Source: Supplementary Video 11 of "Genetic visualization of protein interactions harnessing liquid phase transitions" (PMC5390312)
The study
The authors develop genetically encoded tags that report protein interactions in living cells through the distribution of fluorescence. In the single-construct version, the protein of interest is fused to mAG1 (a monomeric green fluorescent protein) and the PB1 domain of p62, which self-associates into chains. By design, if the protein also pairs with itself, the chains should be crosslinked and green fluorescence concentrated into spots; otherwise it should stay diffuse.

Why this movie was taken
It applies this version to ERK2, a kinase whose self-pairing in living cells is disputed. One Cos-7 cell transiently expressing ERK2-mAG1-PB1 is filmed; green shows where the fusion protein is. There is a single panel. EGF (50 ng/mL) is added at 00:00 on the printed clock (min:sec), which runs from -19:46 to 55:52. The legend says about 10 s between images; the clock and 293 frames average about 15.5 s. No scale is given for the movie.

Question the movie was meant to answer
Does the distribution of the ERK2 reporter in a single living cell change after EGF and, if so, when, where and for how long?

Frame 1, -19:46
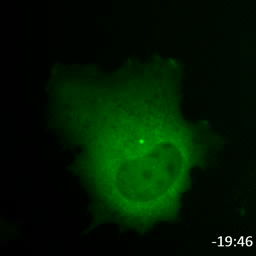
This Cos-7 cell carries a kinase waiting for its signal. In other work, EGF binding to its receptor drives Ras, Raf and MEK, and MEK phosphorylates ERK2; in resting cells much ERK2 is held in the cytoplasm, partly by MEK, and on activation it is released and part of it enters the nucleus. Whether active ERK2 also pairs with itself is the disputed point. Here each ERK2 is tied to mAG1 and a PB1 domain that links into chains, so ERK2 pairing should crosslink chains into bright spots. Spots could also show clustering by other routes, and the large fusion may not move exactly as native ERK2 does.

Nearly twenty minutes before EGF, the reporter is mostly diffuse, as expected if little ERK2 is paired. It fills the cytoplasm, brightest around the nucleus, where the cell is probably thickest, and fades into the thin, ruffled margins. The indented nucleus holds less of it, with darker patches that are probably nucleoli, consistent with resting ERK2. The baseline is not spot-free: one bright focus sits in the cytoplasm beside the nuclear indentation, perhaps a pre-existing aggregate, a body containing endogenous p62, or reporter near the centrosome. A few much fainter specks lie in and around the nucleus.

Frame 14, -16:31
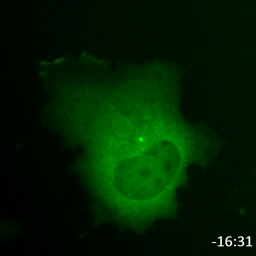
The cell is already remodelling one edge without EGF, while its ERK2 reporter stays in the resting pattern. Over about three minutes, the far corner of the broad lamella pushes outward. A faint rim appears there by about -18:16 and sharpens into bright, curved ridges by -16:31, with a dim, thin sheet behind them, while the small bright tips along the neighbouring margin fade. This looks like a lamellipodium spreading and ruffling, probably driven by Rac and Arp2/3-dependent actin assembly, as in other spreading cells. The ridges probably shine because upfolded membrane holds a thicker layer of cytoplasm, though local reporter recruitment cannot be excluded. Ruffling after EGF will therefore have to be judged against this spontaneous activity.

The nucleus still holds less reporter than the cytoplasm around it. The focus beside its indentation persists in place, so it is a stable body. A few tiny specks at the nucleus come and go in clarity, without a convincing increase in clustering.

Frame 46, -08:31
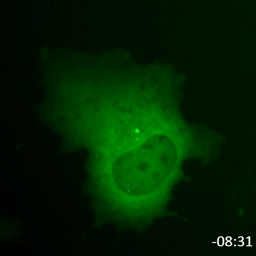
Before any EGF, the cell is shifting its body toward the broad lamella, while ERK2 stays in its resting distribution. The bright ridges at the far corner fade by about -13:46, and the thin sheet behind them persists and gradually fills with reporter, so the protrusion has probably stabilised and cytoplasm has flowed in. A side lobe ruffles briefly around -15:16. Around -10:01 a second ruffle lights the middle of the lamella's front margin and has faded to a faint rim by -08:31, so actin-driven protrusion keeps recurring along this front without any added signal. The nucleus drifts slowly toward the lamella and the opposite margin draws in slightly, trailing thin processes that look like retraction fibres. This suggests slow migration, probably with actomyosin pulling the cell body along.

The main focus travels in the same direction as the nucleus, so it is a lasting body but not a fixed one. A second, fainter focus becomes visible between it and the nucleus by about -12:31 and persists. It may be newly clustered reporter or a small body that moved into focus. One extra spot is not a general rise in ERK2 pairing, but it shows that foci can appear without EGF. The nucleus still holds less reporter than the surrounding cytoplasm.

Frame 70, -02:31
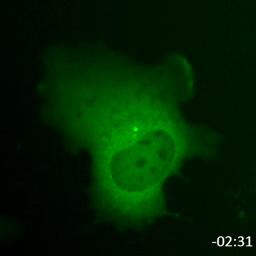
In its last minutes before EGF, the cell opens a second protrusion while its ERK2 reporter stays in the resting pattern. Brief ruffles flicker along the broad lamella's front margin around -07:31. Activity then concentrates at the corner nearer the side lobe, where a broken, beaded rim is clear by -04:31 and becomes a smoother arc by -02:31, with a thin, dim sheet behind it. Actin assembly probably drives this as it did the earlier ruffle, with the rim bright mainly because the folded edge is thicker. Any early EGF ruffling here will start from an edge that is already active.

The rear margin beside the nucleus draws in further, leaving a thin retraction fibre, and the nucleus creeps on toward the lamella, so the slow migration continues. The two foci travel with it and end slightly closer together, perhaps bodies held near the nucleus. Tiny specks come and go, but no lasting new foci form and the nucleus remains dimmer than the surrounding cytoplasm.

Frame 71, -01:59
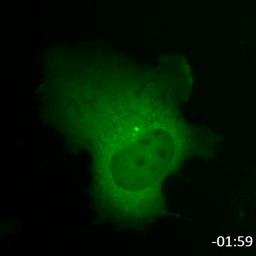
The cell is still at rest: over these 32 seconds ERK2 neither enters the nucleus nor gathers into new large clusters. The apparent change is mostly a shift in focus, probably toward the thin, attached part of the cell, because the lamella margin and retraction fibres sharpen while the nucleoli blur, all at once.

This plane shows more of the cytoplasm's organisation. Small dark gaps and short, winding streaks now mottle the region around the nucleus and the inner lamella, probably mitochondria, vesicles or other organelles that exclude the reporter. The two foci keep their places beside the nucleus. A few faint specks overlie the nucleus, but they may lie just above or below it, so they are not evidence of new ERK2 pairing. Some earlier specks that came and went may likewise have been moving through focus. At the second protrusion, the thin sheet behind the beaded rim is clearer, with no convincing advance. Specks seen after EGF should be compared with this plane.

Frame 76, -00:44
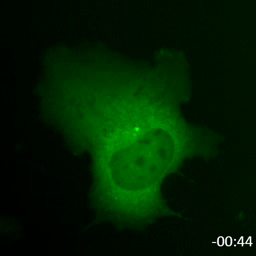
The cell's second protrusion changes direction in the last minute before EGF, while ERK2 stays in its resting pattern. Its outer beaded rim dims within about 30 seconds and is nearly gone by -01:14, leaving the thin sheet in place. The corner facing the broad lamella then edges outward and gains a faint rim by -00:44. The outer ruffle has probably flattened as actin assembly shifted to that corner, so the lost brightness need not mean that ERK2 left the membrane.

The two foci hold their places beside the nuclear indentation. The specks over the nucleus fade while a few sharpen in the cytoplasm behind it, and the dark gaps in the lamella soften, fitting small bodies passing through a drifting focal plane rather than new ERK2 pairing. The nucleus looks slightly brighter, but so does the empty field, so haze could explain it. It remains dimmer than the cytoplasm around it, giving no clear sign of ERK2 entry before EGF.

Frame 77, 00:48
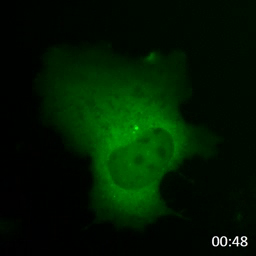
Forty-eight seconds after EGF, ERK2 has not visibly responded: the reporter stays in its resting pattern, with the nucleus dimmer than the surrounding cytoplasm and no lasting new foci. In other cells, the relay from receptor to MEK usually needs a minute or more to move much ERK2 into the nucleus, so this delay is expected. The nucleus has lost the slight brightening seen before EGF along with the haze in the empty field, which supports reading that brightening as haze.

The clear change is at the second protrusion, where the corner facing the broad lamella now carries a compact, blurred bright patch, probably membrane folding upward into a ruffle. EGF can trigger Rac-driven ruffling this quickly, but this corner was already active before zero, so EGF may have strengthened it or played no part. Extra thickness explains the brightness as well as ERK2 recruitment would. The two foci keep their places beside the nucleus, and the cytoplasm's dark gaps sharpen again, probably through focus.

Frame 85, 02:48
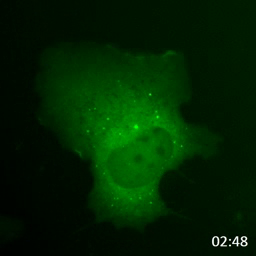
ERK2 now begins gathering into spots across the cytoplasm, the first clear response to EGF. A few faint spots appear around 02:03, and by 02:33 about twenty are scattered around the nucleus and into the inner lamella; most hold their places to 02:48. This onset fits ERK activation in other cells, so active ERK2 may be pairing and crosslinking PB1 chains. ERK2 gathering on scaffolds or on endosomes carrying EGF receptor could look similar. The sharper margins suggest some focus shift, but the sharp plane at -01:59 showed nothing comparable, so focus alone is unlikely to explain the spots.

The spots are essentially cytoplasmic. The main pre-EGF focus stays bright, while its fainter companion blurs into the surrounding cytoplasm from about 02:03, by loss of focus or dispersal. The nucleus looks slightly brighter against its surroundings, perhaps ERK2 starting to enter, but its share of the whole cell's reporter has not yet risen.

Ruffling shifts toward the second protrusion's outer corner, and new bright ridges form on the opposite flank near the nucleus. This spread to a quieter margin makes EGF-driven actin assembly more likely.

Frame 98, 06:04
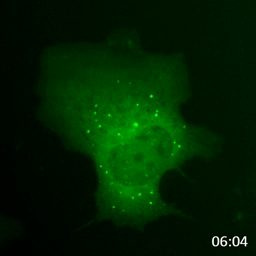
ERK2's cytoplasmic spots mature while some ERK2 may be entering the nucleus. Many spots persist, drift slightly and roughly double in contrast by about 05:00, then level off, so they are lasting bodies. They probably grow by capturing more reporter or by merging with smaller specks, as expected of crosslinked PB1 chains, but this does not prove direct ERK2 pairing.

The nucleus gains on the surrounding cytoplasm early: by about 04:30 the step in brightness at its border is roughly half its pre-EGF size, and it then stops falling up to 06:04. Its share of the cell's reporter rises by about 6% over the interval. MEK has probably released phosphorylated ERK2, letting some of it cross the nuclear pores, although loss of diffuse cytoplasmic reporter into spots would also narrow the gap. The nucleus remains dimmer than its surroundings and the nucleoli stay dark.

From about 05:04, fine specks appear within the nuclear outline and increase by 06:04. ERK2 may be starting to cluster inside the nucleus, though specks just above or below it would look the same.

The flank ridges vanish by 03:18. Ruffling moves along the lamella front, where a thin, rounded sheet pushes out by 06:04, while the flank beside the rear of the cell draws inward.

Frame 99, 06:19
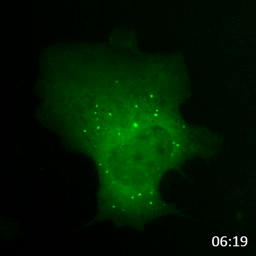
ERK2 keeps its EGF-induced distribution over these 15 seconds, with no clear new step. The empty field darkens, so haze has dropped, yet the nucleus stays only slightly dimmer than the cytoplasm around it. That supports real ERK2 entry rather than added haze, although blurred light from cytoplasm above and below the nucleus still contributes. Fine specks remain within the nuclear outline but do not clearly increase.

The cytoplasmic spots mostly persist and move independently: one in the inner lamella shifts outward, its neighbours move less and in other directions, and several behind the nucleus barely move. The spots are therefore separate, mobile bodies, probably jostled through crowded cytoplasm or sometimes carried along microtubules. A few faint ones dim, which could be loss of focus as easily as disassembly.

At the lamella front, the small new sheet persists while its bright patch fades, probably as a fold flattens.

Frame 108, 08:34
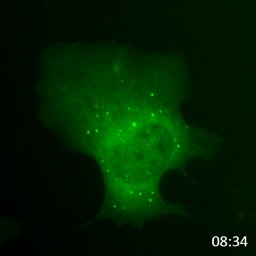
ERK2 is probably now clustering inside the nucleus as well as in the cytoplasm. From about 07:19, more fine specks stand out within the nuclear outline, and several, including a small group near its rear border, persist to 08:34. Lasting specks across much of the nucleus, sparing the nucleoli, favour intranuclear clusters, although bodies just above or below remain possible. They stay finer than the cytoplasmic spots, perhaps because they are younger or limited by less reporter. The nucleus remains slightly dimmer than the surrounding cytoplasm, with no clear further rise in bulk entry.

The cytoplasmic spots stay similar in number but have passed their peak: the strongest lose about a fifth of their contrast by 08:34, so their crosslinks may already be loosening, although a small change of focus could contribute. Two near the lamella side of the nucleus touch around 07:04–07:34, then separate by 07:49, so contact need not lead to fusion, and they may simply have passed at different depths.

The small sheet at the lamella front collapses into a bright tip by 07:19, and its ridge then sweeps inward and fades, consistent with a ruffle carried rearward by actin flow. The rear flank keeps drawing in, lengthening its retraction fibre.

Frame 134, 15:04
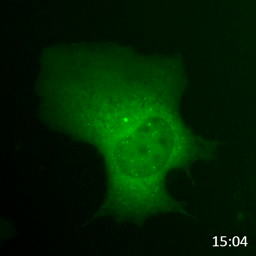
ERK2 is now redistributing its clusters: the cytoplasmic spots disperse while the nuclear ones persist and several strengthen. The cytoplasmic spots, already dimming, fall to about half their contrast by 10:49; few strong ones remain by 12:49, and by 15:04 mostly fine grains are left around the nucleus. Focus drift may contribute, but these grains and the nuclear border are sharp, so real disassembly is likely. Phosphatases and receptor internalisation often limit ERK activity on this timescale in other cells, and the crosslinks may loosen as cytoplasmic ERK2 is dephosphorylated or leaves for the nucleus.

Within the now crisp nuclear border, a pair near the indentation and a group toward the rear hold their arrangement as the nucleus moves. This strengthens the case for intranuclear clusters, probably restrained by chromatin. Even with the border sharper, the nucleus gains slightly on the cytoplasm around it, from about 0.90 to 0.96 of its brightness. A little more ERK2 may have entered, but the cell body narrows here, and thinner cytoplasm beside the nucleus would look the same.

The main pre-EGF focus stays bright while moving slightly away from the nucleus, so it is probably a different kind of body. The lamella-front ruffle fades by 10:49, and the side lobe draws back into ragged tips.

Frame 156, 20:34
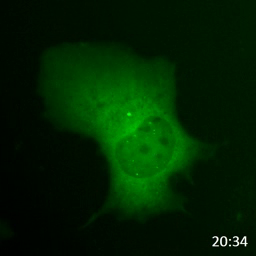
ERK2's nuclear clusters are now thinning out, following the cytoplasmic ones. Many of the fine nuclear specks seen at 15:04, including most of the rear group, fade by about 17:49. By 20:34 roughly ten remain, including a bright one at the rear border and one near the front, while one of the pair near the indentation is lost between 19:34 and 20:34. The nuclear border and nucleoli stay crisp, so loss of focus is unlikely to explain the overall decline, though single specks may drift out of plane. Inducible nuclear phosphatases act over tens of minutes in other cells, so dephosphorylation may be loosening the crosslinks here too.

The remaining cytoplasmic grains also largely vanish, leaving mostly diffuse reporter mottled by organelles, yet the main pre-EGF focus persists, supporting its separate nature. The nucleus stays dimmer than the cytoplasm on its lamella side but nearly matches the band around the rest of its border, so the clusters are lost without clear bulk ERK2 export.

The second protrusion's outer edge draws in, while a thin sheet spreads into the bay between side lobe and rear.

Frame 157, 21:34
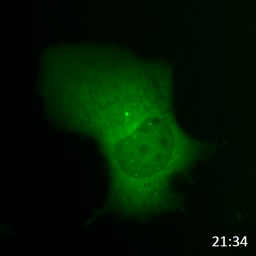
ERK2's remaining nuclear clusters weaken a little further over this minute, continuing the slow decline rather than starting a new step. A close-set pair in the front half of the nucleus fades to faint traces and the bright speck at the rear border dims, while the front speck beside the nucleoli, two along the indentation and one farther back keep their arrangement. Continued loosening of the crosslinks would explain this, but the focal plane has probably moved: the lamella margin and retraction fibres soften as the nucleoli become better defined, so the dimmer specks may partly have left focus.

The whole cell and the empty field darken together, so the lower overall signal does not show reporter loss. The nucleus remains dimmer than the cytoplasm beside it, without clear bulk export. The main pre-EGF focus stays bright and shifts slightly toward the lamella, still outlasting the EGF-induced spots. The second protrusion's outer edge keeps drawing in, probably as its adhesions release.

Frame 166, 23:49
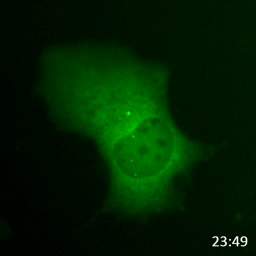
ERK2's nuclear clusters keep thinning, but unevenly. The front speck and one of the two along the indentation hold until about 22:34, then fade to traces by 23:49. The other indentation speck becomes a little more distinct, and one farther back and one at the rear border keep their places. The survivors stay sharp inside a crisp nuclear border, so continued loosening of crosslinks is likely, although individual specks may have left the focal plane. The persistent ones may be held by more crosslinks or by a nuclear structure.

From about 22:34, the cytoplasm beside the nuclear indentation looks more mottled, with a few faint specks near the main focus. Organelles coming into focus probably explain this better than a second wave of ERK2 clustering. The nucleus and empty field brighten together, so they give no evidence of renewed ERK2 entry.

The second protrusion's outer edge retreats further and the side lobe narrows toward a thin tail, so both margins are probably still withdrawing.

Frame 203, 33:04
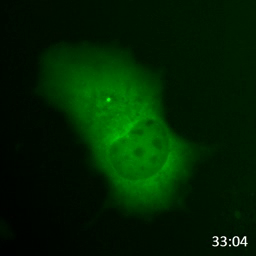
ERK2's EGF-induced clusters nearly disappear from the nucleus, one at a time. The speck at the indentation first strengthens, peaking around 26:04, while the one farther back and the one at the rear border hold. The rear speck then fades by about 28:49 and the farther-back one by about 30:04. The indentation speck roughly halves by 27:49, yet one remains there, later on the border itself, until 32:49, and only a trace is left at 33:04. The nuclear border and nucleoli stay crisp, so the crosslinks have probably loosened, perhaps as ERK2 is dephosphorylated. The nucleus still holds diffuse reporter, slightly less than nearby cytoplasm, so cluster loss need not mean export.

The main pre-EGF focus remains bright and moves well away from the nucleus into the lamella, mostly between about 24:49 and 27:19, nearly stopping after 30:04. Motor transport could carry it; the earlier idea that it is held near the nucleus now looks weak.

A ruffle lights the flank beside the nucleus, opposite the side lobe, from about 27:19, is brightest near 28:19 and spreads as a small folded sheet until about 30:19, then subsides. That flank ends farther out while the adjoining lamella corner and the second protrusion withdraw, so the cell is reshaping locally even as its clusters disappear.

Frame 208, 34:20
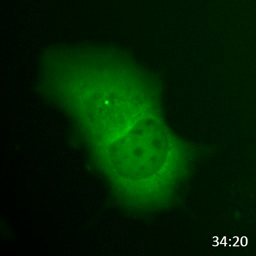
ERK2 stays unclustered in this plane over these 76 seconds. No spots re-form in the nucleus, which remains evenly filled apart from its nucleoli and slightly dimmer than nearby cytoplasm. A tiny trace at the indentation is faintly visible until about 33:34 and lost in the smooth border by 34:20. The nuclear response has faded at this mid-nuclear level, with no second wave, although clusters nearer the top or bottom of the nucleus would be missed.

The main pre-EGF focus resumes a slow movement, now slightly back toward the nucleus and sideways, without dimming. This reversal suggests jostling or two-way motor transport rather than steady outward delivery. Dark gaps around it become more distinct and rearrange, probably vesicles or other organelles that exclude the reporter.

The flank beside the nucleus, opposite the side lobe, becomes active again: a faint, thin bulge appears from about 33:49, with a small brighter tip nearby by 34:20. Renewed actin-driven protrusion is likely, showing that edge activity continues without visible ERK2 clusters.

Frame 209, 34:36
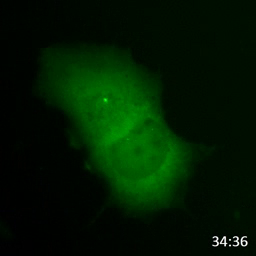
ERK2 has probably not started a new response in these 16 seconds; instead, a different depth of the cell has come into view. The retraction fibres and flank margin sharpen while the nucleoli and nuclear border blur together, so the focal plane has probably dropped toward the attached side. There, two tiny specks appear within the nuclear outline, one just inside the indentation and one near the front beyond the nucleoli.

They could be surviving ERK2 clusters low in the nucleus, or small bodies in the thin cytoplasm beneath it. The indentation speck lies close to where a speck lingered at the border about two minutes before, so it may be the same body seen at its own depth. Rapid new clustering is possible but less likely, because both appear exactly when focus changes.

The nucleus stays dimmer than nearby cytoplasm, and the empty field darkens too, so the overall dimming does not show ERK2 export. The main focus shifts slightly away from the nucleus again, fitting back-and-forth motion. The flank bulge and tip look clearer, but focus may account for that.

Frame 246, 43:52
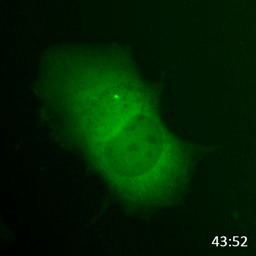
ERK2 stays essentially unclustered, while the cell pushes out a new lamellipodium on the flank opposite the side lobe. The two tiny specks within the nuclear outline remain faintly visible until 37:36, then are lost by 39:06. Through those minutes the nuclear border and nucleoli stay soft, so the focal plane has probably changed little and the specks' loss is likely real. They are lasting bodies at this depth, probably the last remnants of the response. A few fainter points flicker later without building into a second wave. The nucleus remains diffusely filled and slightly dimmer than nearby cytoplasm, so export is still not evident.

The flank's bulge extends with a bright tip by 37:36, becomes a beaded ruffle farther out at 40:52, and by 43:52 leaves a thin sheet filling the bay up to the lamella corner. Actin assembly probably drives this. The second protrusion meanwhile withdraws to a pointed remnant, probably still held by an adhesion, so the cell is shifting sideways.

The main focus drifts toward that withdrawing side, still bright, past clearer organelle gaps.

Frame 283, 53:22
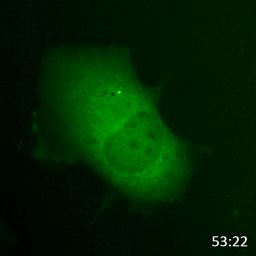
ERK2 remains unclustered nearly an hour after EGF, while the cell builds its flank lamellipodium further outward. A few fine grains become visible around the nucleus, but they stay far weaker than the early response and could reflect focus. The nucleus keeps its diffuse reporter, slightly dimmer than nearby cytoplasm, so losing clusters still has not meant clear export.

The flank advances in bursts: bright ridges form by 47:07, shrink to two patches by 48:52, dim by 51:52, then return as a beaded rim around a broader thin sheet by 53:22. Repeated actin-driven ruffling probably extends it, while the side lobe's tail shortens and the rear draws in slightly.

Round dark gaps become more distinct in the cytoplasm, including a pair that settles beside the main focus. They are probably vesicles or lipid droplets that exclude the reporter, perhaps macropinosomes taken in by ruffling, though no uptake is seen. The focus stays bright and shifts only slightly, still unlike the transient EGF-induced spots.

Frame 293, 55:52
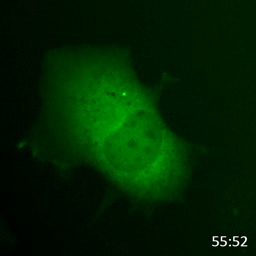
ERK2 ends the movie mostly diffuse, with no second wave of clustering. A few faint specks near the rear nuclear border stay far weaker than the early response, and the nucleus remains slightly dimmer than the cytoplasm on its lamella side. In this cell, EGF-induced spots appeared in the cytoplasm by about 2.5 minutes, were strongest at about 5–6 and had largely dispersed by 15. Nuclear specks emerged from about 5–7 minutes, were strongest at about 10–17 and had mostly faded by 28–33. This fits transient, activity-linked ERK2 pairing, but scaffold or endosome clustering remains possible.

The flank lamellipodium stops advancing evenly. Its beaded rim fades by 53:52, a ridge lights its rearward edge at 54:07 and gathers at the corner by 55:07, then fades as a bright tip persists on a thin process beyond. The adjoining margin draws in, leaving a pointed corner, probably as actin assembly becomes localised around an adhesion.

The main focus moves away from its neighbouring dark gaps, so it is probably not tethered to them, and it outlasts the whole response.

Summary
In other cells, EGF acts through Ras, Raf and MEK to phosphorylate ERK2, and some ERK2 then enters the nucleus. Here PB1 chains should turn ERK2 pairing into spots. For nearly 20 minutes before EGF, this Cos-7 cell keeps the reporter mostly diffuse and lower in the nucleus, with one lasting cytoplasmic focus and, from about -12:31, a fainter companion, while the cell migrates slowly and ruffles. No response is visible at 00:48. Cytoplasmic spots appear around 02:03–02:33, are strongest at about 05–06 min, halve in contrast by 10:49 and mostly disperse by 15:04. The nucleus gains on the cytoplasm around it between about 02:30 and 04:30 and slightly more between about 10 and 18 min, suggesting partial ERK2 entry. Fine specks emerge there from about 05–07 min and are strongest at about 10–17 min. They thin out by 20:34 and are nearly gone by 33:04, with two traces until 37:36. Dephosphorylation may loosen the crosslinks, but the movie does not report it. The reporter then stays mostly diffuse to 55:52, while the second protrusion withdraws and a new flank lamellipodium forms.

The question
Yes, the distribution changes, and for this cell the movie answers clearly for the cytoplasm and partly for the nucleus. Few foci exist at -19:46 and -00:44. Cytoplasmic spots are widespread by 02:33, still prominent at 08:34 and mostly gone by 15:04, lasting about 10–13 minutes. Nuclear specks follow from about 05–07 min and largely fade by 28–33. Their persistence inside a crisp border at 15:04 favours a nuclear location, but specks just above or below cannot be excluded. Bulk nuclear entry is only suggested, because the gain is small and the cell also changes shape and focus. In a second cell with the same reporter (Supplementary Video 10), cytoplasmic spots also build from about 2–3 min but peak near 10 min and last longer, so the onset is repeatable but the duration is not. Neither movie can show whether spots mean direct ERK2 pairing, or that EGF rather than addition itself triggered them.

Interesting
Nuclear clusters start later and last longer than cytoplasmic ones, and several hold their arrangement as the nucleus moves. Biochemical work in other cells placed ERK dimers on cytoplasmic scaffolds, with nuclear ERK acting mainly as monomers (PMC4885846), so nuclear spots would be unexpected if they report pairing. Nuclear ERK2 may pair too, or clusters may be held together by the PB1 chains or chromatin. I am moderately sure of the timing, less of the cause. Imaging nuclear and cytoplasmic ERK activity sensors with confocal stacks, an ERK2 pairing mutant, and MEK inhibition after spots form would test this.

The main focus predates EGF, outlasts the response and moves back and forth through the lamella. It is probably a different body, such as a p62 body or aggregate; I am confident that it behaves differently, not of its identity. Staining for endogenous p62, photobleaching and nocodazole would help.

The cell withdraws its second protrusion to a pointed remnant by 43:52 and builds a lamellipodium on another flank. EGF might redirect polarity, but ruffling before EGF makes spontaneous turning equally plausible. Vehicle controls in many cells and a Rac activity sensor would separate these.

